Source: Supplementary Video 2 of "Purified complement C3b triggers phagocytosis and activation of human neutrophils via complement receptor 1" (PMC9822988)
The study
The authors coat bacteria, beads and glass with purified C3b, without serum, and test how neutrophils from healthy donors respond, with antibody (IgG) coatings for comparison.

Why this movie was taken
It is an edited, slide-style comparison of single-cell experiments. A micropipette on the right holds one non-adherent neutrophil by gentle suction; a second pipette on the left brings one coated polystyrene bead into contact. Beads carry C3b (nominal 4.47 µm) or rabbit anti-BSA IgG (nominal 5.0 µm). Transmitted light, no fluorescent marker, room temperature. The opening slide has nine columns, one C3b experiment each, with time running downwards; scale bar 10 µm (from the matching paper figure). The closing slide plots bead position (µm, relative to its position after attachment) against relative time (s): three C3b traces blue, three IgG traces red. The layout in between is not known for certain. Frame interval is not stated. Some slides carry the authors' own text.

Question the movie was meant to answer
How do the neutrophil's shape and the bead's position change over time with each coating, and do the two coatings differ?

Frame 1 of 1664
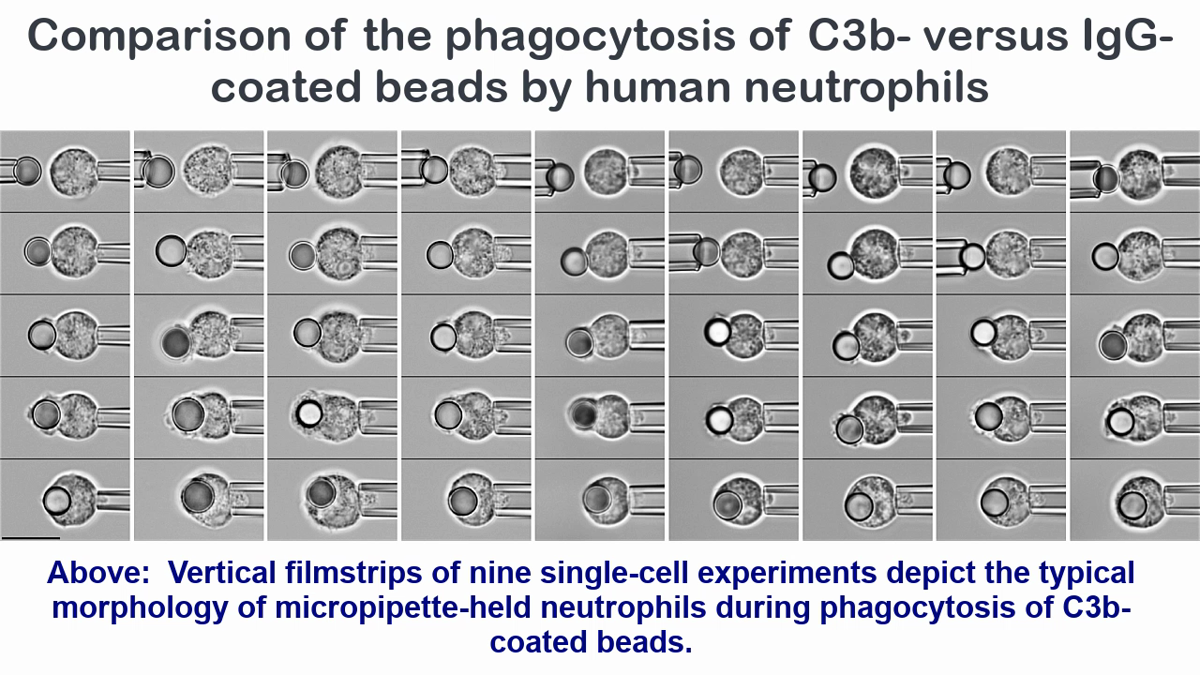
Each human neutrophil here is a passive, unattached phagocyte until it meets a target. It is held by gentle suction and presented with one C3b-coated bead, so surface receptors must recognise the coating without serum. From other work, complement receptor 1 binds C3b and Fcγ receptors bind IgG. Receptor engagement can drive actin assembly that pushes membrane around a target, while cortical tension and probably contractility draw it inward; surface folds supply the extra membrane. The experiment asks whether C3b alone triggers this programme, and whether its shape changes and bead movement differ from those with IgG.

This opening slide already summarises the C3b outcome. At the top of each column the neutrophil is round, granular and smooth-edged, as expected of a quiescent cell, with the bead still at its pipette. Lower down, the bead stays on the cell without the pipette, so it has adhered. Several cells then extend thin, ruffled protrusions around and even beyond the bead while the main body stays fairly round, pointing to a local response at the contact. By the bottom row all nine beads lie largely or wholly within the cell outline, consistent with engulfment, although a projected image cannot prove the phagosome has sealed. Without time stamps the filmstrips give order, not speed, and IgG is not yet shown.

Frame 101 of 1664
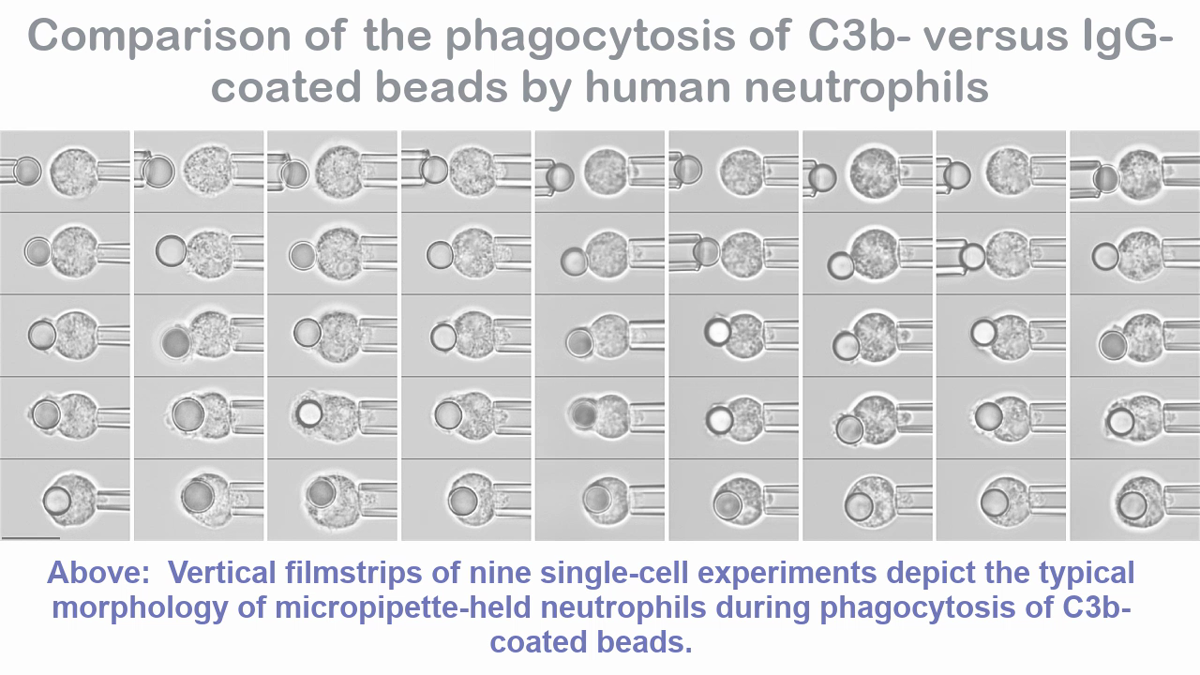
The neutrophils did nothing new over this interval. The same nine filmstrips are fading out as a slide transition, so the paler, lower-contrast cells do not reflect degranulation, swelling or any other cellular change.

The unchanged stills do support one refinement on order. In the fourth row, several cells already have ruffled membrane around the bead's far side while much of the bead still sits outside the round cell body; only in the last row does the bead lie deep within a rounded outline. With C3b, the cells therefore seem to push membrane outward first and draw the bead in later, probably by actin-driven protrusion followed by cortical tension. Timing and the IgG comparison are still to come.

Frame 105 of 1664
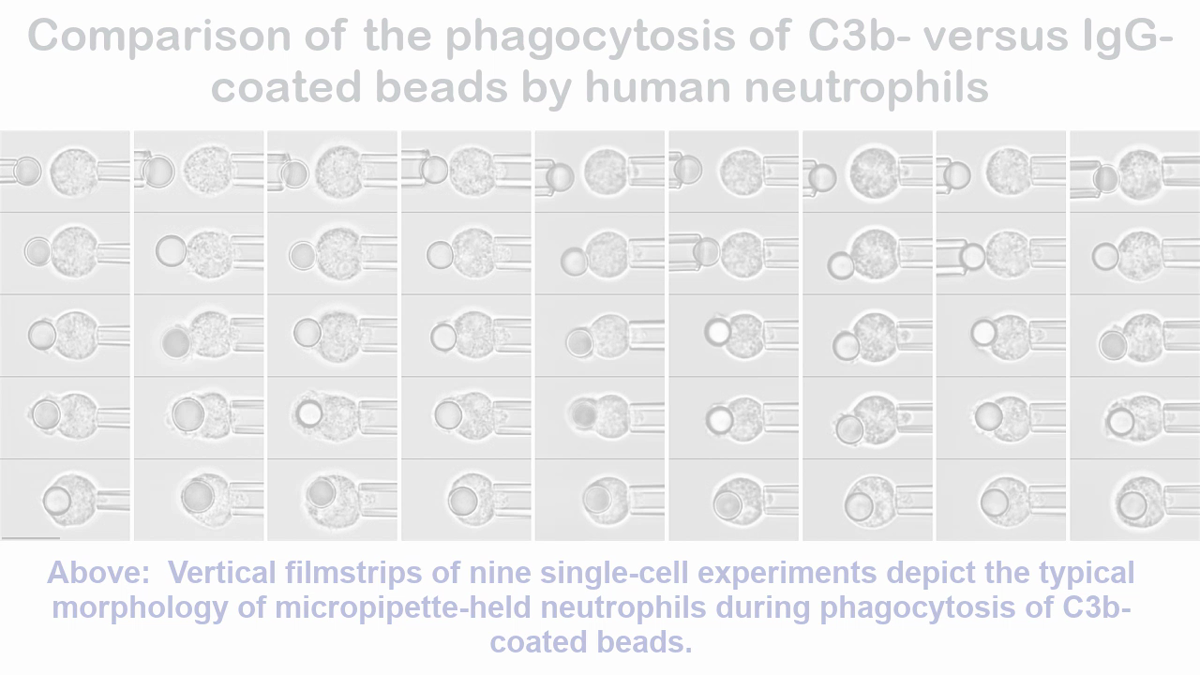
The neutrophils show no new behaviour here: these are the same C3b stills, fading further toward the next slide, so the interval says nothing about speed or about IgG.

The stills do add that the response stays local. In the three columns at the right-hand end, small ruffles first appear beside the attached bead, and by the fourth row they surround much of it, while the membrane elsewhere stays mostly smooth and the cell body largely round. C3b contact therefore probably triggers actin assembly near the engaged receptors rather than activating the whole cortex, although actin is not labelled. The bead also switches between bright and dark within a column, most likely because it shifts in height relative to focus, so its apparent overlap with the cell is only an approximate guide to how far it has been engulfed.

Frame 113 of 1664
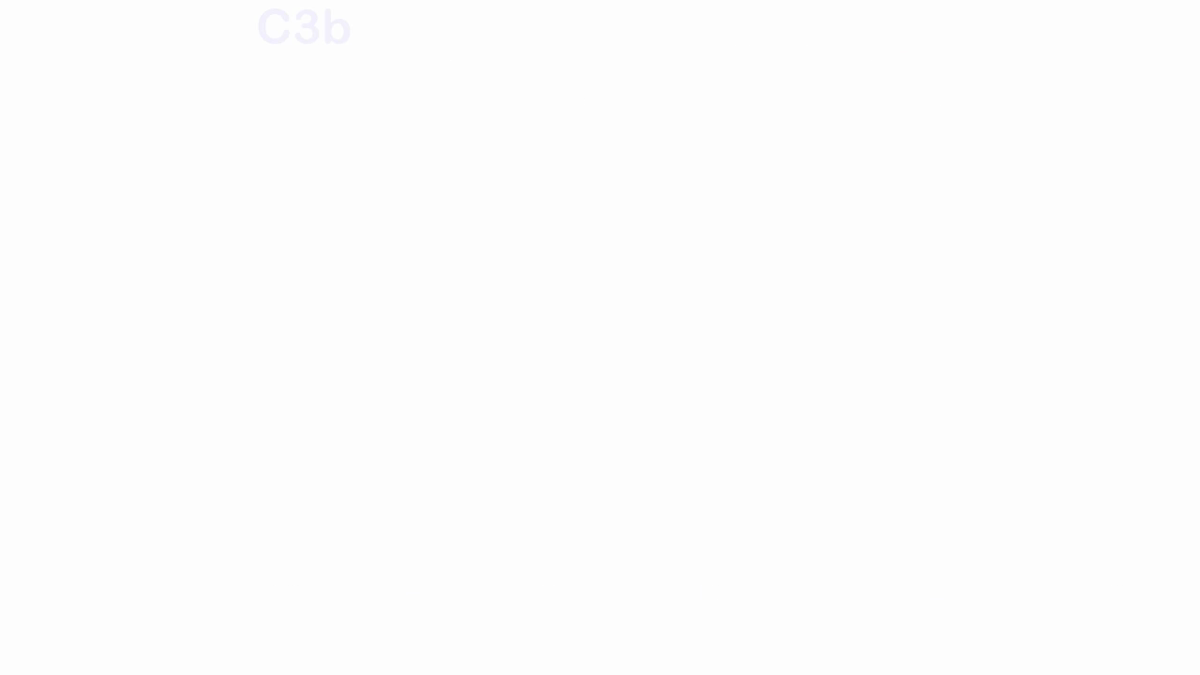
No neutrophil is in view now, so this interval says nothing new about the cells. The C3b filmstrips have faded out completely, and only a faint "C3b" label has appeared over an empty slide. Its place over the left half suggests that a C3b experiment will be shown there, probably beside an IgG one, but no IgG label or cell is visible yet.

The stills left open how the neutrophil times its outward push and inward pull. If protrusion and cortical tension act in sequence after C3b contact, a continuous recording should show the bead staying put or being pushed slightly outward before it moves in. If inward pulling starts at once, the bead should move toward the cell body while membrane is still rising around it. Comparing this balance between coatings would test whether complement and Fcγ receptors drive the same mechanical programme.

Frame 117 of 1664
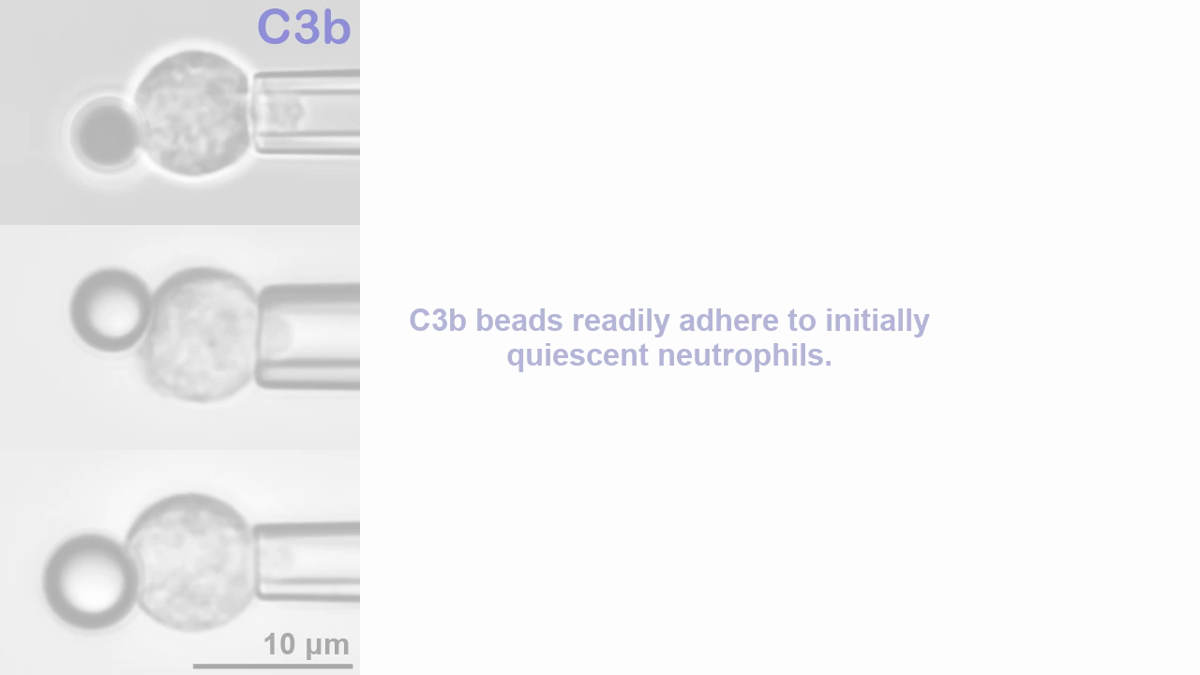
Three neutrophils, each carrying one C3b bead, are at the adhesion stage, before any visible phagocytic response. No second pipette touches the beads, so the cells themselves hold them, each at a narrow contact on an otherwise round, granular body. No ruffle or cup rises around any bead. The small tongues of cell inside the holding pipettes, clearest in the top cell, are drawn in by suction and are not pseudopods.

The authors' text says that C3b beads "readily adhere to initially quiescent neutrophils", which fits the smooth outlines. Binding therefore seems not to require prior activation. Complement receptor 1 is the likely partner, since it binds C3b directly, whereas CR3 mainly recognises iC3b and generally needs activation to bind well; neither is labelled here. Bonds can probably form before actin reshapes the cell.

The slide is only fading in, so timing remains unknown. My earlier guess of an adjacent IgG experiment is not borne out so far: text occupies that space.

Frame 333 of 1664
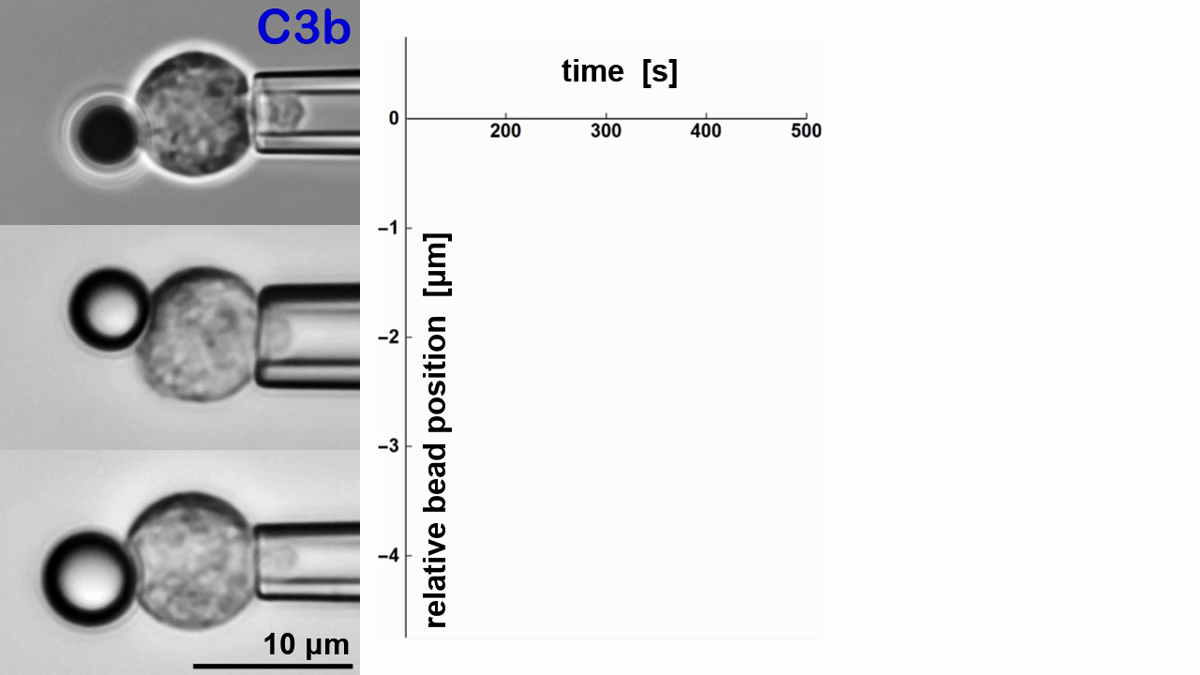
The three neutrophils remain in the quiescent, bead-bound state: each body is still round and smooth-edged, no cup rises around its C3b bead, and the granules and bead contacts look essentially unchanged. These may be held stills, so this cannot be read as a delay between C3b binding and the phagocytic response.

The authors say they will follow "the ensuing phagocytosis" through bead position relative to the opposite edge of the cell. That links the bead to the cell's own mechanics: negative values probably mean the cell draws it inward, and the small range above zero would show protrusion pushing it outward first. A fall of around 4 µm would approach one bead diameter, as expected if the cell takes in nearly the whole bead. Bead position alone will not report membrane spreading around it, so cell shape must be read alongside. The axis runs to 500 s, indicating a process followed over minutes, but no trace is drawn yet.

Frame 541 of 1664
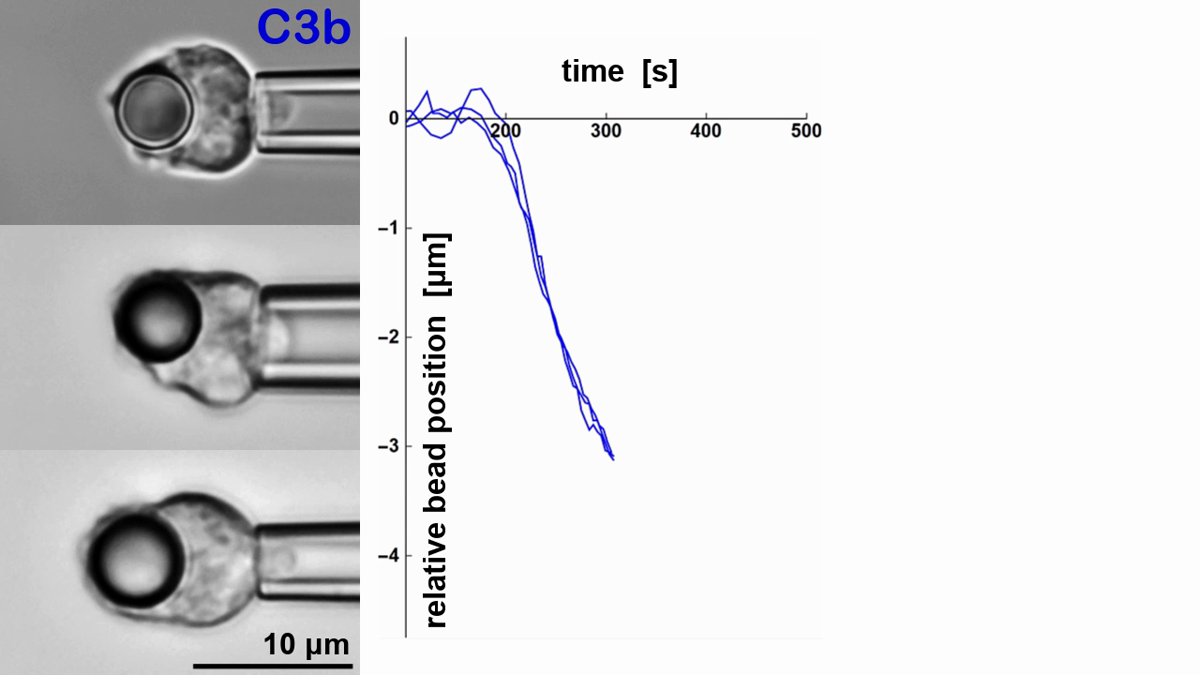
The neutrophils have moved from simply holding the C3b beads to engulfing them. All three bodies first stay round while the beads hover near zero. Then, from roughly 175-190 s, thin membrane rises beside the beads, clearest as a lamella standing partly off the bead on the middle cell, and spreads to the far side. By about 300 s the beads have moved some 3 µm inward, indenting the bodies, though sealed phagosomes are not shown.

Inward travel starts near 170-200 s and runs at roughly 0.03 µm/s before slowing slightly. Early outward excursions stay below about 0.3 µm, close to trace noise, so the cells spread membrane without first pushing the bead out. Spreading leads: the paper's first movie shows this same top cell, and its authors mark the cup as covering more than half the bead at a stage matching about 210 s here, when the bead has moved only about 0.6 µm. They attribute the displacement after cup closure, from a stage near 250 s, to the cell rounding up. Actin-driven spreading therefore probably starts first and overlaps with the inward pull, while cortical tension or contractility drives much of the later travel.

The close overlap shows similar pulling kinetics, but time is relative and the traces may have been aligned, so it does not establish a shared lag after binding.

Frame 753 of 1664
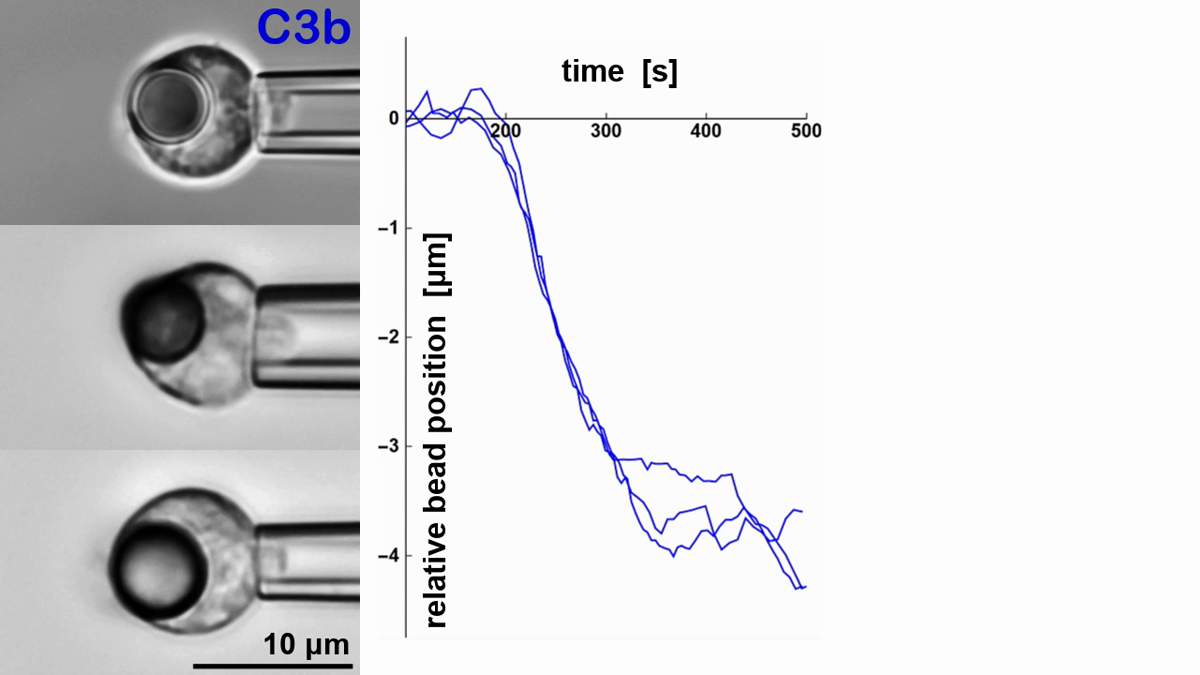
The neutrophils are finishing uptake and returning to a compact, resting-like shape. The ruffles beside the C3b beads subside, the notches between bead and body fill in, and each outline becomes a smooth envelope running over the bead. The middle cell, the most distorted, loses its concave flank but remains somewhat tapered around the bead. Actin-driven protrusion is probably ending while cortical tension rounds up the cell and its load, as expected once the cup has closed, though the seal itself cannot be seen.

The inward pull slows sharply after about 310-360 s, and the cells then differ. The bottom cell's bead stalls between −3.1 and −3.3 µm for about 115 s before moving deeper. The middle cell does the opposite: its bead is deepest, near −4.0 µm, at about 370 s, while the body is squeezed short against its pipette. The bead then moves back by about 0.4 µm as the body rounds up, so re-rounding can shift a bead outward as well as inward. By 500 s the traces end near −3.6 to −4.3 µm, approaching one bead diameter. The beads remain near the cell front, so nothing here shows transport toward the cell centre.

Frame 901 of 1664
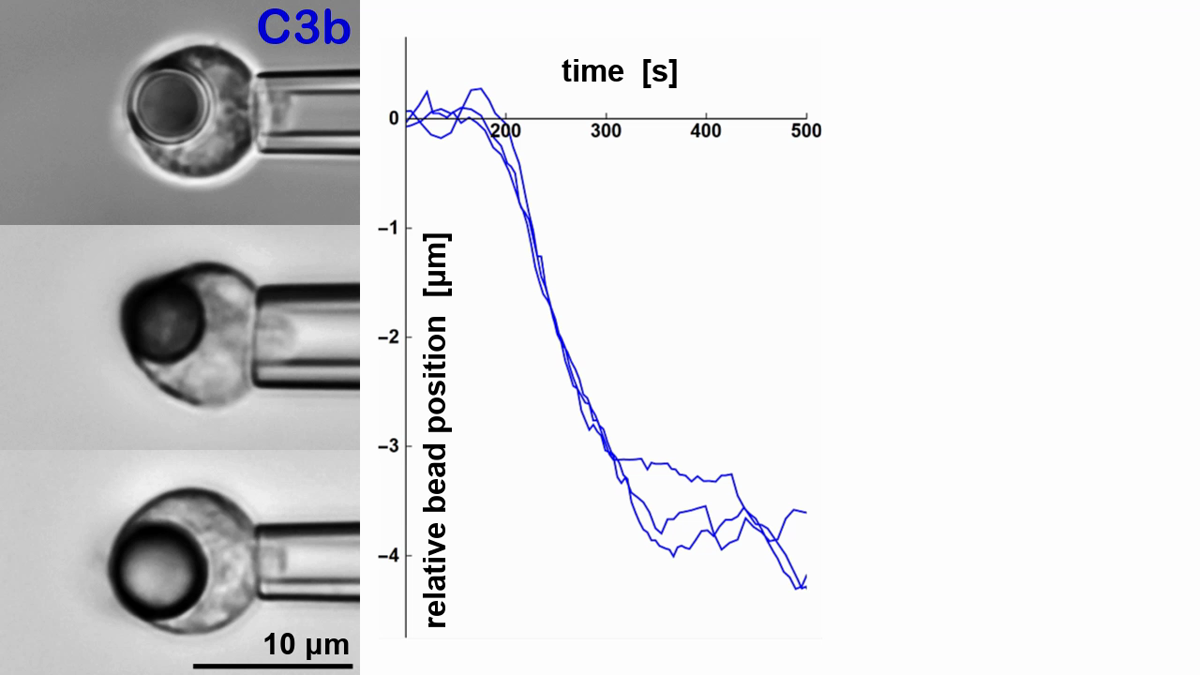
The neutrophils stay in their end state: three compact cells, each with a C3b bead inside its smooth outline, and no new ruffle, release or movement toward the cell centre. These appear to be held final images, so they do not test whether the phagosomes remain stable. The only addition to the traces is an uptick of about 0.1 µm at 500 s, no larger than their usual noise.

The authors announced "the same experiment with IgG-coated beads", so Fcγ receptors should be the main ones engaged next. If both receptor types feed into the same actin and tension machinery, the IgG beads should follow a similar inward slope, with thin ruffles rising alongside. A different slope, an outward push or a different cell shape would point to coating-specific mechanics. The IgG beads are nominally larger, with about 25% more surface to cover, so a modest difference in uptake time or final depth need not reflect receptor signalling.

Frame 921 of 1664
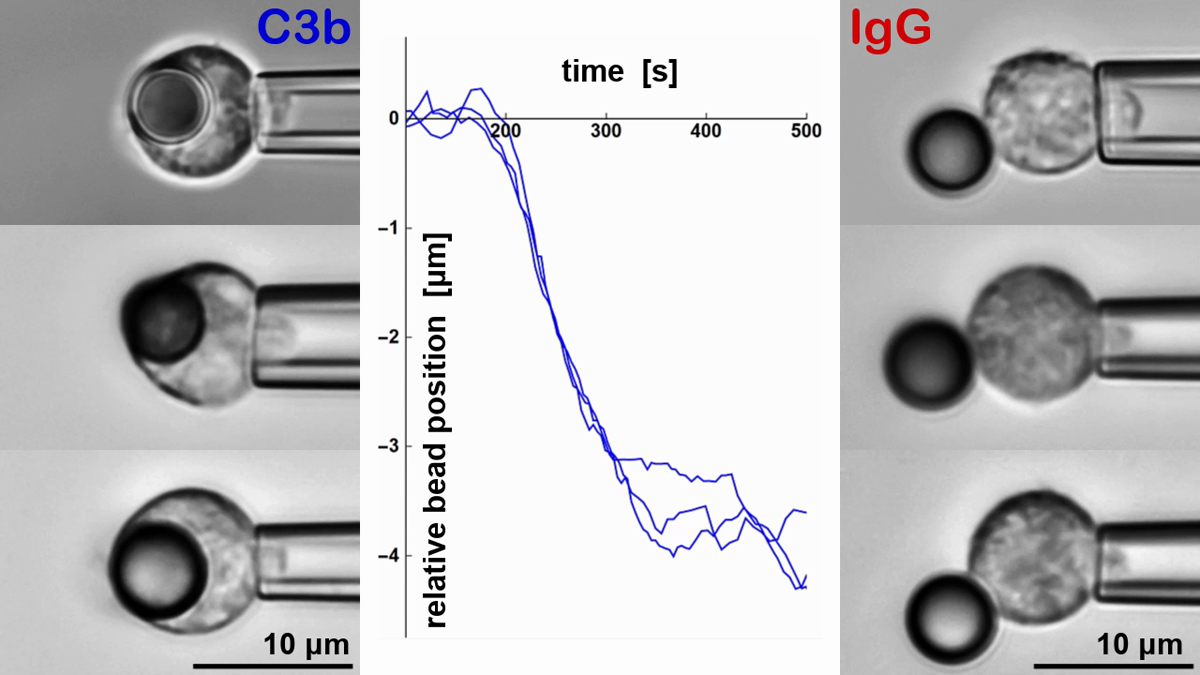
Three more neutrophils now appear at the starting point of the IgG test, each holding one IgG-coated bead but not yet engulfing it. Their bodies are round, smooth-edged and granular. Each bead touches over a narrow patch with no cup, ruffle or indentation, and no second pipette supports it, so the cells' own bonds probably hold it. The likely partners are FcγRIIa and the abundant, GPI-anchored FcγRIIIb, which bind IgG directly.

This state closely resembles the C3b cells before uptake, so later differences should not simply reflect cells that were already spread or polarised. The top and bottom beads sit obliquely to the holding pipette, so an inward pull need not run along its axis.

The C3b cells remain held in their final state, which allows side-by-side comparison as I first guessed. The IgG cells are only fading in and have no traces yet, so nothing can be said about their response or its speed.

